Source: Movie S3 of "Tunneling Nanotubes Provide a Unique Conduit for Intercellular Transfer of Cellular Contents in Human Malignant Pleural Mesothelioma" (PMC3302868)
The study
The authors look for tunneling nanotubes (TnTs) in cultured mesothelioma cells and patient samples, and test what they carry and which conditions change their number. They define TnTs as long, thin, actin-based extensions that connect cells and are not attached to the substratum, so they often lie out of the focal plane.

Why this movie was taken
It is a scratch assay, used to examine TnTs in relation to cell invasion and proliferation. MSTO-211H cells (human biphasic mesothelioma line) were grown for 72 hours in low-serum, high-glucose, acidic medium, then scratched with a micropipette tip to make a gap, and fresh medium was added. Single brightfield panel, no fluorescent marker. One image every 30 min; the printed clock (hours:minutes) runs from 00:00 to 23:30. The scale bar's length is not stated. White arrows and an arrowhead in some later frames were added by the authors.

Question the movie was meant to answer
How do cells bordering the scratch behave over about a day, and do any TnTs form among them; if so, when and where?

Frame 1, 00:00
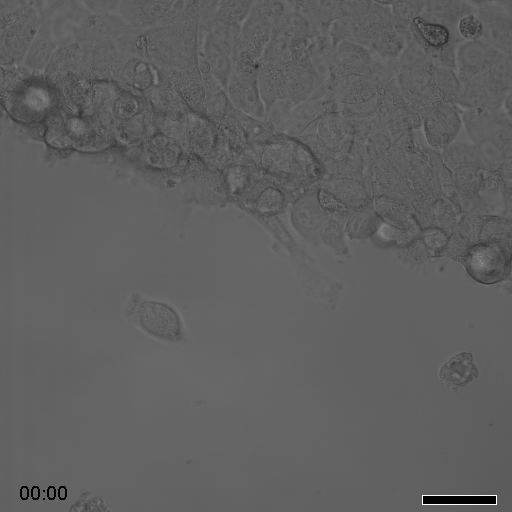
MSTO-211H mesothelioma cells grow as an adherent sheet held by cell-cell and substrate contacts, and the scratch has just torn that sheet. In other wounded monolayers, losing neighbours frees the border cells to polarise: Arp2/3-driven actin pushes lamellipodia into the gap, new adhesions give traction, and actomyosin pulls the cell body forward. Tunneling nanotubes are a different actin structure, suspended between cells, and known to form either by protrusion or when touching cells move apart. The low-serum, acidic, high-glucose pretreatment probably primes these cells, so the movie asks whether nanotubes appear as the border invades.

At this moment the border is injured and not yet organised for migration. Its cells are heaped and rounded into a thick rim, several so tall that they act as lenses, as expected where a tip has peeled and rolled back the sheet, while cells farther behind remain flat and confluent. No broad lamellipodia are evident, and the faint strands and granular patch just ahead of the rim are probably retraction fibres or torn remnants. A few isolated cells lie in the gap, one spindle-shaped and perhaps still attached, another ragged and possibly damaged. No nanotube clearly bridges two cells, though one out of focus could be missed.

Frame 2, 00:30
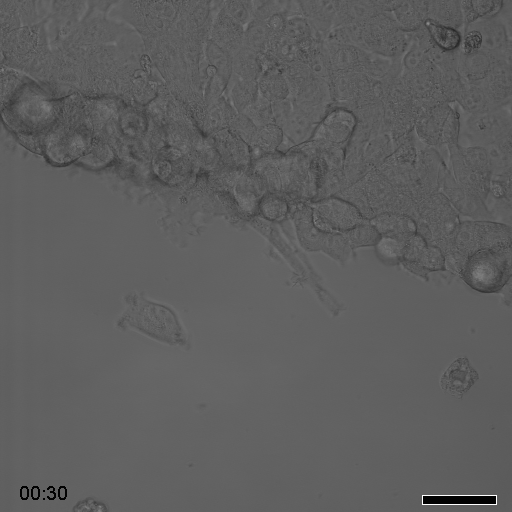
The border cells are starting to regain adhesion and polarity, but they have not yet advanced as a sheet. Toward the right of the rim, some cells now put out thin, pointed, flattened margins toward the gap, probably early actin-driven protrusions gripping new substrate. The rim has moved little beyond the drift shared by the debris. Much of it is still heaped, and one rounded cell has changed shape into a finger-like bulge over the sheet behind, so the piled cells are still rearranging.

The spindle-shaped cell in the gap has broadened and drawn out corners, which supports its being alive and attached. The ragged cell has not spread.

The strands and patch ahead of the rim now look like one long, double-edged process with a tattered side and a free end. It joins no second cell, so it is not a demonstrated nanotube. A torn remnant or retraction fibre remains likely, though sharper focus may explain its clearer outline and a growing protrusion cannot be excluded.

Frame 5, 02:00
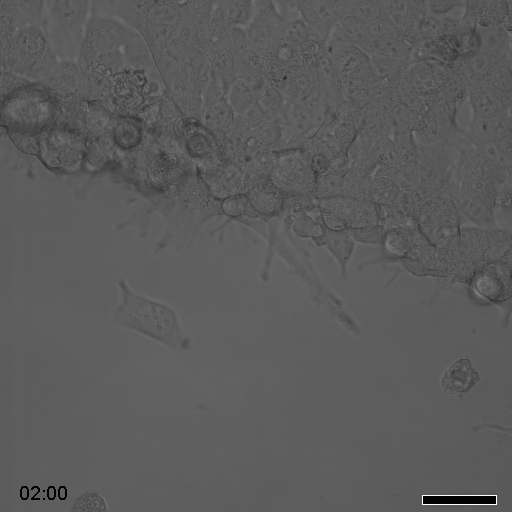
The border cells have moved from regaining grip to actively probing the gap, mostly with narrow processes rather than a broad lamellipodial front. Blurred, branching strands now fringe the middle of the rim, and one cell farther along tapers into a pointed protrusion. Polymerising, bundled actin probably drives them.

The long process has extended by about a third of a scale bar since 00:30 while the ragged cell ahead of it stayed fixed, so a growing protrusion now fits better than the torn remnant I favoured. Another process has entered the gap from beyond the field edge. Those with visible tips end freely, so I see no demonstrated nanotube; their blur suggests some may be raised off the substrate.

The rim has advanced only slightly. The finger-like bulge has subsided and lumpy cells beside it have flattened, probably respreading. The lone cell has drawn a corner toward the border without reaching it. Behind the rim, a cluster of blebs has enlarged, perhaps a wounded cell dying.

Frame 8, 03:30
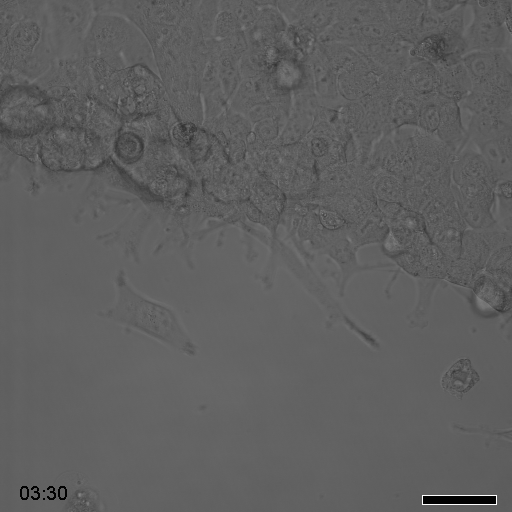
The border cells are turning their respreading into outward reach, while the rim itself advances little. Heaped cells along the middle and right of the rim have flattened and merged into the sheet, probably as new adhesions form. Farther right, a forked flattened process has entered the gap. The long process keeps lengthening, its tip now narrower and sharper, and the one from beyond the field edge extends too. Continued actin assembly probably drives both.

A blurred strand from one border cell now seems to meet its pointed neighbour's process, arching over a small bay in the rim. This is the first candidate cell-to-cell link, but two processes may merely overlap or touch, so I would not yet call it a nanotube.

Behind the rim, the blebbing cell has become a smoother, vacuolated dome. A second cell, deeper in the sheet, blebbed and then ballooned within 90 minutes, which suggests death with membrane failure, although brightfield cannot prove it.

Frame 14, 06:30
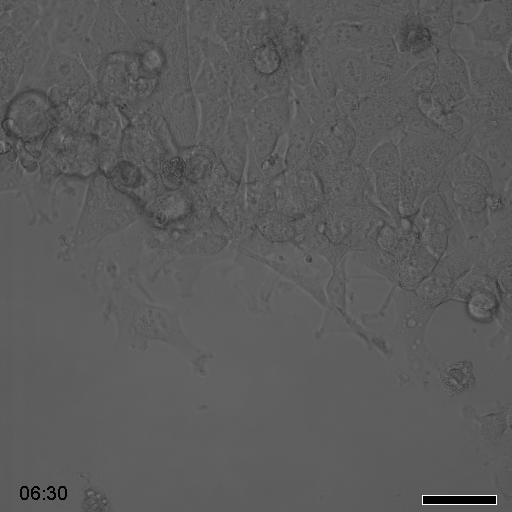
The border has shifted from probing to advancing: cells are filling their narrow processes with flattened cytoplasm, and the rim has moved visibly into the gap while the fixed debris has not. The forked process has become a broad, vacuole-bearing lamella approaching the ragged cell, probably through branched actin and new adhesions. The long process gained little at its tip. A pointed neighbour has laid its cell body against it and pushed a foot across to its gap side, so the small triangular sheet there belongs to that crossing cell.

At the field edge, a cell has probably divided. It withdrew its process, was rounded by 05:00, was a pair of touching round cells by 05:30, and is respreading with a ruffled margin now. That order fits mitosis, though a second cell arriving from outside the field cannot be excluded.

The lone cell has spread thinner, its upper corner now among the border's processes.

At the bay, a thin strand still spans the two neighbours, one of which is the cell now meeting the long process. Persistence strengthens the nanotube candidate, but suspension and true continuity remain unproven.

The vacuolated cell behind the rim has blebbed again, so its smoothing was not recovery.

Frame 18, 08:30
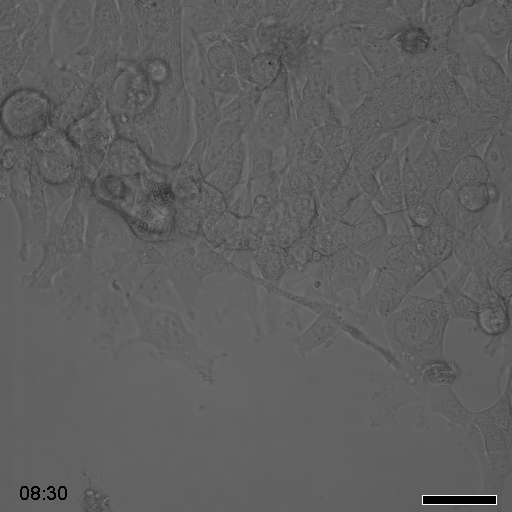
The border cells are now carrying their bodies into the gap as well as their margins. The vacuole-bearing lamella beside the ragged cell now holds a large nucleus with a nucleolus, so adhesion in front and contraction behind have probably drawn the cell body forward. The ragged cell first shifted toward the rim, then became squashed. The lamella reaching it probably gripped it and pulled it back by retrograde actin flow, so it no longer serves as a fixed reference.

A cell of the pair at the field edge has spread toward this lamella. Their margins now meet or overlap, enclosing cell-free space with smooth concave edges that suggest actomyosin tension.

The neighbour that was crossing the long process has moved its nucleated body to the gap side, while the process has narrowed into a cord running past it. Crossing without visibly deflecting the cord suggests the two are only lightly attached. The tip of the process now lies close to the vacuolated cell.

At the bay, the strand was still traceable at 07:30, but advancing cytoplasm has since filled in and it is no longer distinguishable. That link was probably a transient contact, although a hidden nanotube remains possible.

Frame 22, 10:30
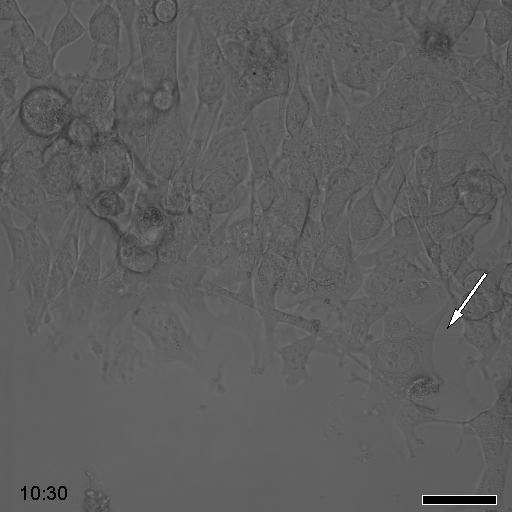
Contact between border cells is now being drawn out into thin links as their broad margins withdraw. The overlap between the nucleated, vacuole-bearing cell's territory and the cell from beyond the field edge has shrunk to a taut cord with flared ends, probably by contraction and lamella retraction. That fits strand formation by cells separating, although a retraction fibre would look similar.

At the authors' arrow, a much fainter, straight strand crosses the cell-free space from the nucleated cell to the cell opposite. Their margins were still joined here at 09:00; the strand became traceable at 09:30 as they parted, and it has lengthened with the space. Separation of touching cells is one of the two known routes to nanotubes (PMC13237313), so this is the best candidate so far, but its suspension, actin content and continuity cannot be established here.

On the long process, a dark granular clump has moved rearward from behind the tip since 08:30, while the part beyond it kept reaching outward until 10:00. That part has now thinned or become hidden where it meets the nucleated cell.

Near the arrowed space, one rounded cell has become a rounded pair, possibly by division. Behind the rim, the vacuolated dome has faded, consistent with death, though defocus could contribute.

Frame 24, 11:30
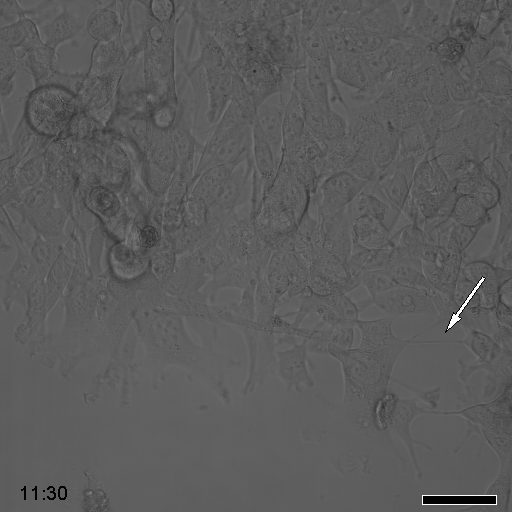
The nucleated border cell is pulling away from its neighbours, and the arrowed strand lengthens between them, as expected for a nanotube drawn out by separation. Over the hour its body moved away from the opposite cell, which became more compact, probably through contraction and loss of adhesion. The space they border roughly doubled in width, yet the strand stayed straight and became clearer. Its straightness suggests tension, and lengthening without breaking would require added membrane and probably actin. A fainter branch runs toward the cell above. This strengthens the nanotube candidate, but an elastic retraction fibre still fits, and suspension and open-ended continuity remain untested.

The ragged cell was carried along, which supports its being attached to the migrating cell. The lower cord persists, and a frayed process now lies in the cell-free space on a fine strand.

The granular clump, now a compact knob, has moved farther rearward on the long process, while the process beyond it appears broader again and reaches the nucleated cell. The knob therefore behaves as a bulge travelling on the process, either cargo or displaced cytoplasm.

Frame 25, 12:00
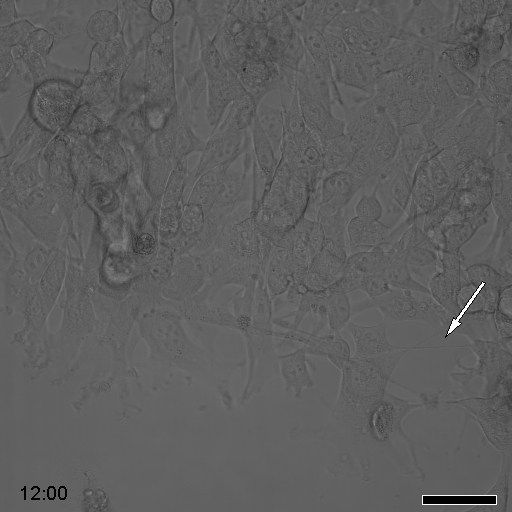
The cell opposite the nucleated cell has switched from compacting to respreading, yet the arrowed strand still connects across the space. That cell now pushes a lobed margin into the space below the strand, probably through renewed Arp2/3-driven actin assembly. The strand stays taut, with little change in length, so the stretching has largely paused. Its branch to the cell above also persists. Endurance through this shape change supports a stable link, but does not separate a nanotube from an adherent fibre.

A second nucleus seems visible above the lower one, so my "nucleated cell" may be two closely apposed cells, leaving the strand's owner uncertain.

The frayed process now meets the lower cord, as if the two strands had zippered together, though overlap is possible.

The knob has moved farther toward the base of the long process while the process beyond remains full. This favours a travelling bulge, perhaps cargo or a membrane swelling carried rearward, over a retracted tip.

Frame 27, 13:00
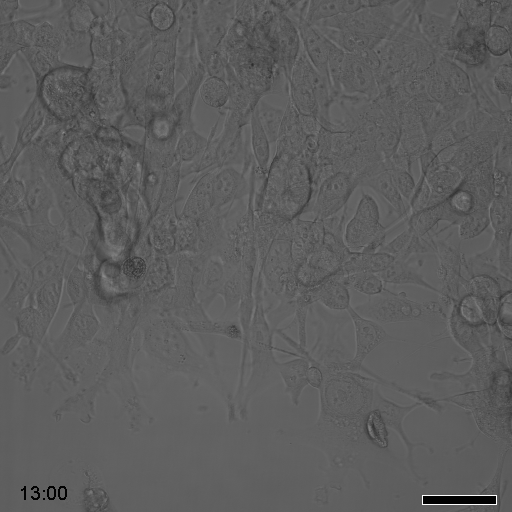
The two cells I had treated as one are separating, which helps assign the arrowed strand. The upper cell has narrowed into a triangle with its own nucleus and stays joined to the larger, lower cell by a tapering tail, probably as contraction outpaces adhesion at their shared border. The strand leaves the upper cell's free side, so that cell is its likely owner. It is now fainter, spreading into several fine lines, some slightly bowed. Tension may have fallen as the opposite side pushes a smooth margin and a blunt finger into the space, though defocus would also weaken it. I can claim neither rupture nor a stable nanotube.

The long process now aligns across the lower cell with the frayed process, so the latter is probably its far end, meeting the lower cord, rather than a separate strand zippering onto it. Its middle has thinned, leaving an oval body beside it, and the knob has reversed direction slightly, so its rearward transport was not sustained.

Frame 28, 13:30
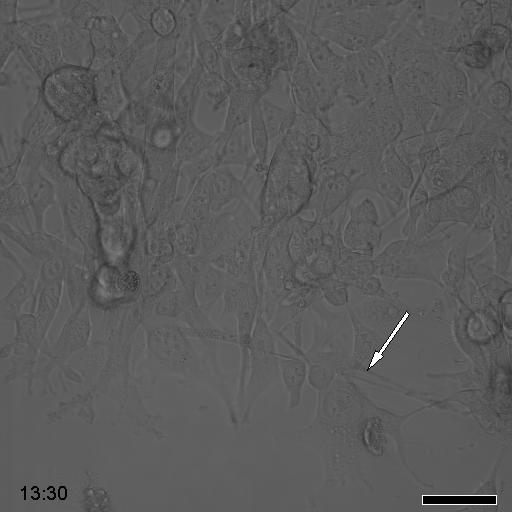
Retraction along the cell-free space is removing broad contacts and exposing the long process as a separate structure. The large lower cell has withdrawn its upper margin into a smooth concave edge, probably under actomyosin tension, while the process now runs clear of it from the triangular cell's tail, at the authors' new arrow, toward the opposite cell. It passes beyond its earlier frayed end, across the lower cord, and appears to reach that cell. Its blur is compatible with suspension, making it a second nanotube candidate, but it is broad, and crossing cannot be distinguished from fusion.

The earlier strand is still faintly traceable, mainly near the opposite cell, so complete rupture is not supported. The cell above has pulled back from its contact there, leaving small bodies in the space and a spur on the opposite margin, as retracting cytoplasm can.

The knob on the long process has moved outward again, so its rearward run of about four hours has reversed. Two-way movement argues against simple one-way delivery toward the rim, but motors or shifting tension could each produce it.

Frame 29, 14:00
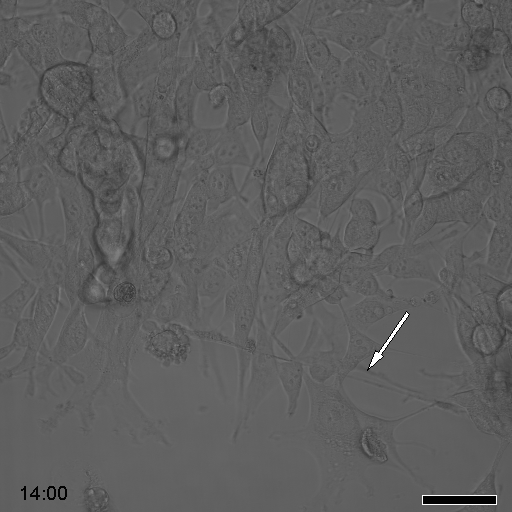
The lone cell from the gap, since reached and surrounded by the border, has collapsed within 30 minutes into a raised, lumpy body covered in blebs. Strong cortical contraction and loss of adhesion probably drove this. The irregular blebbing favours apoptosis over mitotic rounding, which is usually smoother, but brightfield cannot settle it. The granular part of the long process lies along this cell's edge and did not collapse with it. The process grew from the rim and only later came to lie over the lone cell, so they touch, but it is probably not that cell's own extension.

Around the arrowed space, the large lower cell has pulled its margin back further into a smooth, deep arc, leaving more of the second nanotube candidate spanning cell-free space. The candidate kept its straight course, so it does not depend on that margin. Its parallel lines may be two strands or the edges of one. They now meet a dense spindle-shaped swelling at the lower cord beside the opposite cell. The process's frayed end lay near here, so the swelling is probably that end gathered up, though transport or fusion is unproven.

The earlier strand survives mainly as a faint stub near the triangular cell; its trace near the opposite cell is lost, so rupture is now more plausible, although defocus could hide it.

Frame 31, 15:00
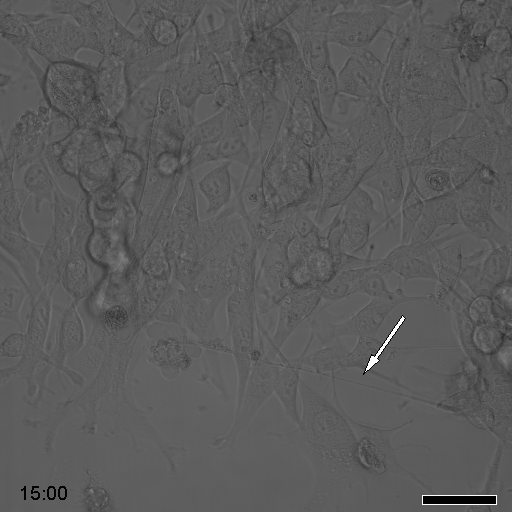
Contact-dependent links are giving way while the straight strands persist. The lower cord lasted through the first half hour, then detached from the opposite cell; it now ends freely in a small knob, as expected when contraction exceeds adhesion. The large lower cell has also pulled away from the triangular cell, leaving only thin tethers between them.

Its withdrawal shows that the second candidate's parallel lines are two strands converging on the spindle-shaped swelling. One leaves the triangular cell at the arrow; the other is the long process, traceable past the knob along the edge of the blebbing cell. Both stayed straight after losing any support from that lower cell, which strengthens the case for suspended, taut nanotubes, though continuity is untested. A fine upper strand again spans the space, so my suspicion that the first one ruptured was probably wrong, unless this is a replacement.

The blebbing cell has shrunk to a compact granular body from which several smooth, thin-edged blisters bulge, supporting death with late membrane failure. A cell behind the rim has also blebbed.

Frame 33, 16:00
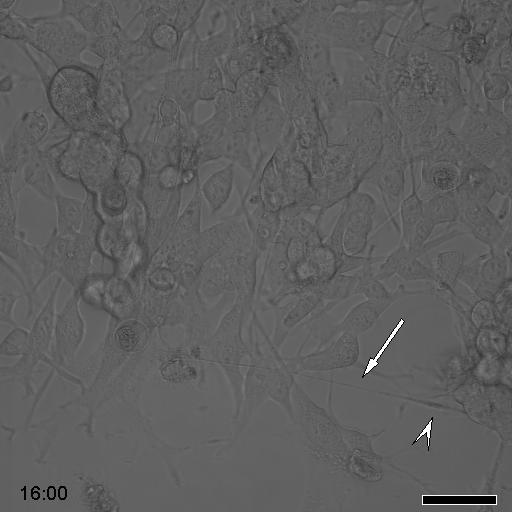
The long process now holds as a thin, taut line while the cells and strands around it give way. The triangular cell has rounded its free side into a smooth club, probably by contraction. Its arrowed strand is fainter and forked: one branch kinks away and the other only faintly reaches the long process. The fine upper strand has gone. Since 15:30 a thin-edged blister from the blurred mass beside the opposite cell has ballooned across its path, so it may have been broken or displaced.

At the arrowhead, the spindle-shaped swelling stayed beside the opposite cell for half an hour, then shifted away from it, leaving a thin stretch between. This fits material moving inside a tube, a bulge sliding along it, or the process's own end retracting toward its origin; transfer between cells is not shown.

At the other end, the knob moved about two-thirds of a scale bar toward the dying cell within half an hour as the granular process shrank. Collapse of the process explains this without cargo transport. The dying cell is a compact remnant whose blister has grown larger and fainter. The line skirts its upper edge and ends in granular material there, so it is uncertain whether the remnant anchors it.

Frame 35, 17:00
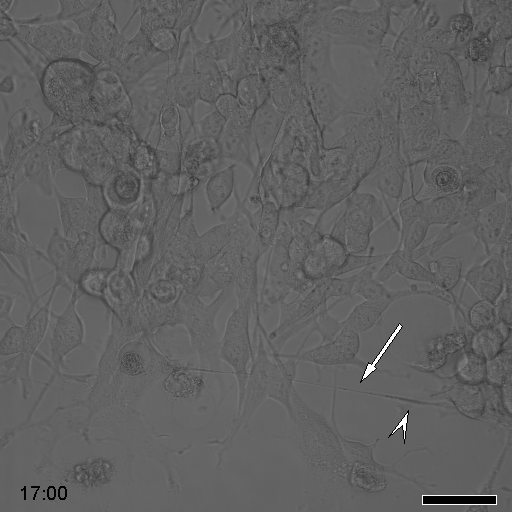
The swelling on the long process is now travelling away from the opposite cell while the line stays taut. It advanced in both half hours, and the opposite cell's near margin did not withdraw, so cell retreat alone cannot explain the widening thin stretch. This fits cargo carried inside or along the process, perhaps by actin-based motors, a membrane bulge driven by tension, or the process's own end cytoplasm retracting along it. A sliding junction between merged strands remains possible, and delivery into a cell is not shown.

Behind, the line ends in a dark knot that touches the remnant's edge and continues as a finer strand to a border cell. Its anchorage may therefore be that cell or the flat cytoplasm around it, not the dead one, and the line has become sharper.

The arrowed strand from the triangular cell has let go of the long process. It now runs part of the way across as a thinner line with a small dark end, short of the opposite cell, which has rounded and kept only short spikes on that side. Just above, the blurred mass has become a sharp, granular, ragged body still carrying the wide, thin-walled blister, probably a dying cell.

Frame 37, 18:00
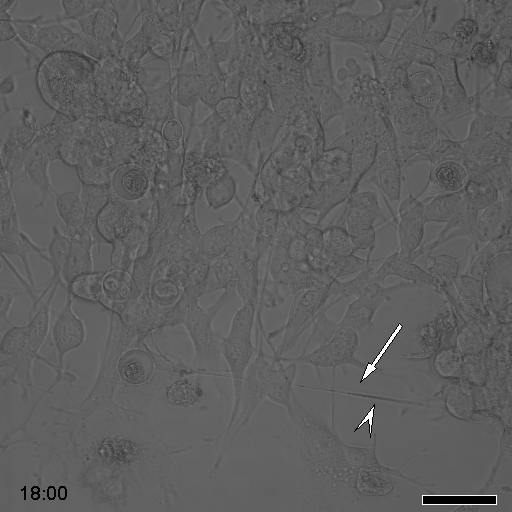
The swelling keeps travelling along the taut long process, away from the opposite cell. It moved roughly a fifth to a quarter of a scale bar in each half hour, while that cell's margin advanced much less. Such steady, one-way progress argues against a passive wobble and fits cargo carried in or on the process, though a tension-driven bulge, a retracting end or a sliding strand junction would look the same. The swelling has stretched into a longer spindle, and the link behind it, to the opposite cell, is faint. It now nears the fine tether joining the triangular cell to the large lower cell; the process crosses that tether without kinking, so they probably do not pull on each other.

Death is spreading nearby. The small dark, round cell that had long sat in the heaped cluster now lies beside the remnant, as the dense core of a growing, clear-rimmed sphere. This is more like ballooning than mitosis, though brightfield cannot decide. A blebbed body has appeared deep in the sheet, and a smooth blister has grown above the opposite cell's cluster. The process still ends at its knot beside the remnant, so it outlasts these losses.

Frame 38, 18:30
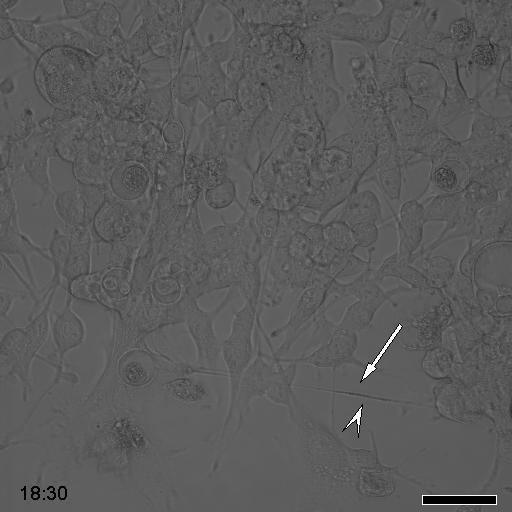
The opposite cell's cluster is being pushed into the cell-free space, and the long process stays straight as its span shortens. Beside that cluster, the smooth blister has enlarged, probably because a failing cell is taking up water. The opposite cell and its rounded neighbour have shifted away from it together, which suggests pushing, though crawling could add. A passive slack thread should bow as its anchor approaches, so the process probably shortened elastically or by taking up membrane and actin.

The swelling has again moved away from the opposite cell's original position, into a longer, slightly beaded spindle whose leading end nears the tether. The step of the swelling as a whole was similar to the cell's own shift, so the link between them barely lengthened. Unlike the previous intervals, this one cannot separate cargo transport from the whole process being carried along or reeled in.

The ragged body above has loosened and formed a pale, thin-walled bleb, which supports dying. At the other end, the remnant has flattened and a narrow gap has opened between it and the knot where the process ends. The knot hardly moved, so the remnant is probably not its anchor.

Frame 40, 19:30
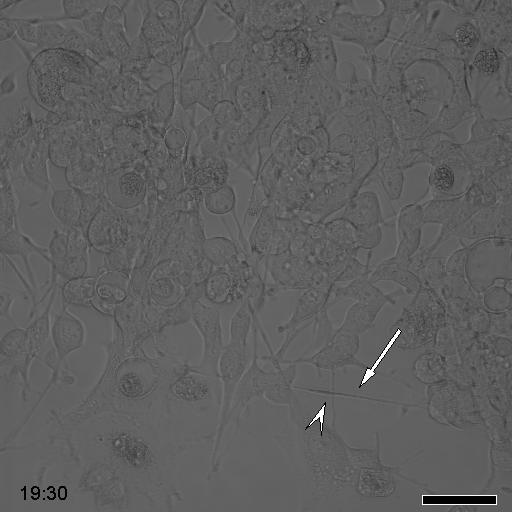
The swelling is still travelling along the taut long process, and over this hour the process cannot simply have been carried along with the opposite cell. The swelling moved about a quarter of a scale bar in each half hour, while that cell's margin advanced far less. The link between them therefore lengthened, so last interval's ambiguity does not extend here. Steady one-way movement favours cargo driven along actin, though a membrane bulge, a retracting end or a sliding strand junction remains possible.

The swelling's leading part has now passed the tether, which stayed straight and in place. This supports the two strands crossing without joining. The swelling is nearing the border cell where the process passes out of clear view, so delivery is still not shown. Farther back, the finer strand behind the knot has pulled away toward its border cell, yet the line stays taut, so the knot is probably held by the flat cytoplasm or substrate beneath it.

Death continues to spread. Behind the rim, a flat cell blebbed within 30 minutes, then gathered into a rounded, granular mass. The wide blister of the ragged body vanished, probably bursting, and the body has swollen.

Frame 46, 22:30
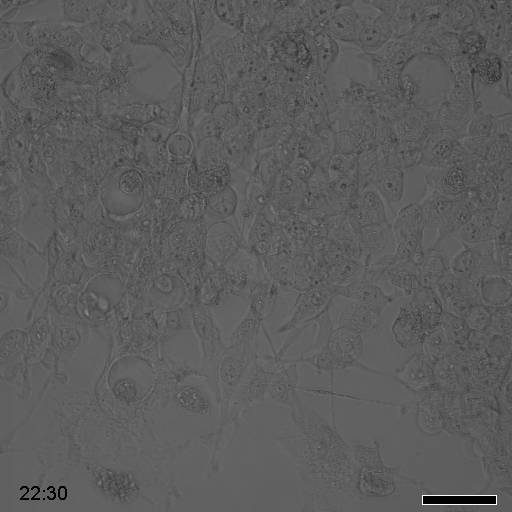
Motility across the border is failing, and the swelling's long run along the process has ended. The swelling advanced a little more by 20:00, stalled beside the border cell where the process passes out of clear view, and by 22:30 sat slightly farther back and looked more granular and beaded. Failing transport would explain this, as would an obstruction or lost membrane tension; delivery is still not shown.

The surrounding cells hardly move after about 21:00. Their cytoplasm has paled and many nuclei and nucleoli stand out, which suggests widespread swelling and death, though focus may contribute. Exhausted or acidified medium, or imaging stress, could be responsible. The granular, rounded mass behind the rim has broken into debris, and the blister beside the opposite cell's cluster has shrunk, probably by leaking.

The process remains taut, so its persistence now looks more like structural stability than evidence of living exchange. Toward the opposite cell it passes a small fixed knob, in place since about 15:00, and appears to reach that cell's swollen margin. The triangular cell's strand also spans the space again, because the opposite cell's rounded neighbour has moved or swollen to meet its end.

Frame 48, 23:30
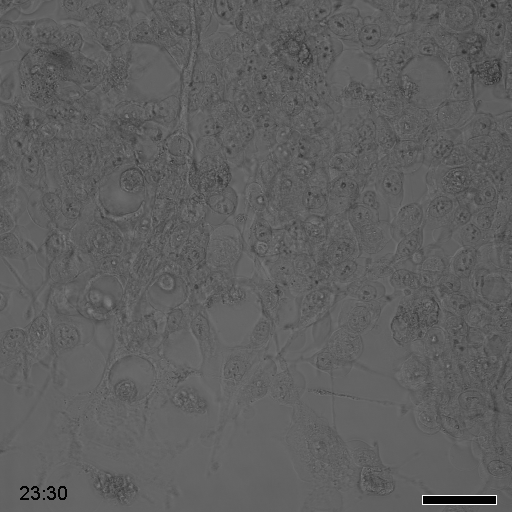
The border has come almost to rest: its cells no longer crawl or extend processes, and the gap ends the movie unclosed. In the sheet near the border, a small cell-free space has widened slightly as neighbouring edges and granular material drew back, more likely shrinkage and loss of adhesion than migration. More nuclei and nucleoli stand out in pale cytoplasm, consistent with failing cells, although a focus change contributes.

The swelling remains stalled near the tether, its leading end perhaps slightly farther back, so no delivery into a cell was shown. Beyond it, the process is harder to trace, by defocus or breakage; toward the opposite cell it is still straight and passes the small fixed knob to the cell's margin. The triangular cell's strand still spans to the neighbour.

Overall, border cells probed, advanced partway and then failed. Candidate nanotubes appeared from about 09:30, across spaces opened by separating cells, but one used a process that had grown out from the border earlier. Their suspension, actin content and open continuity remain unproven in brightfield.

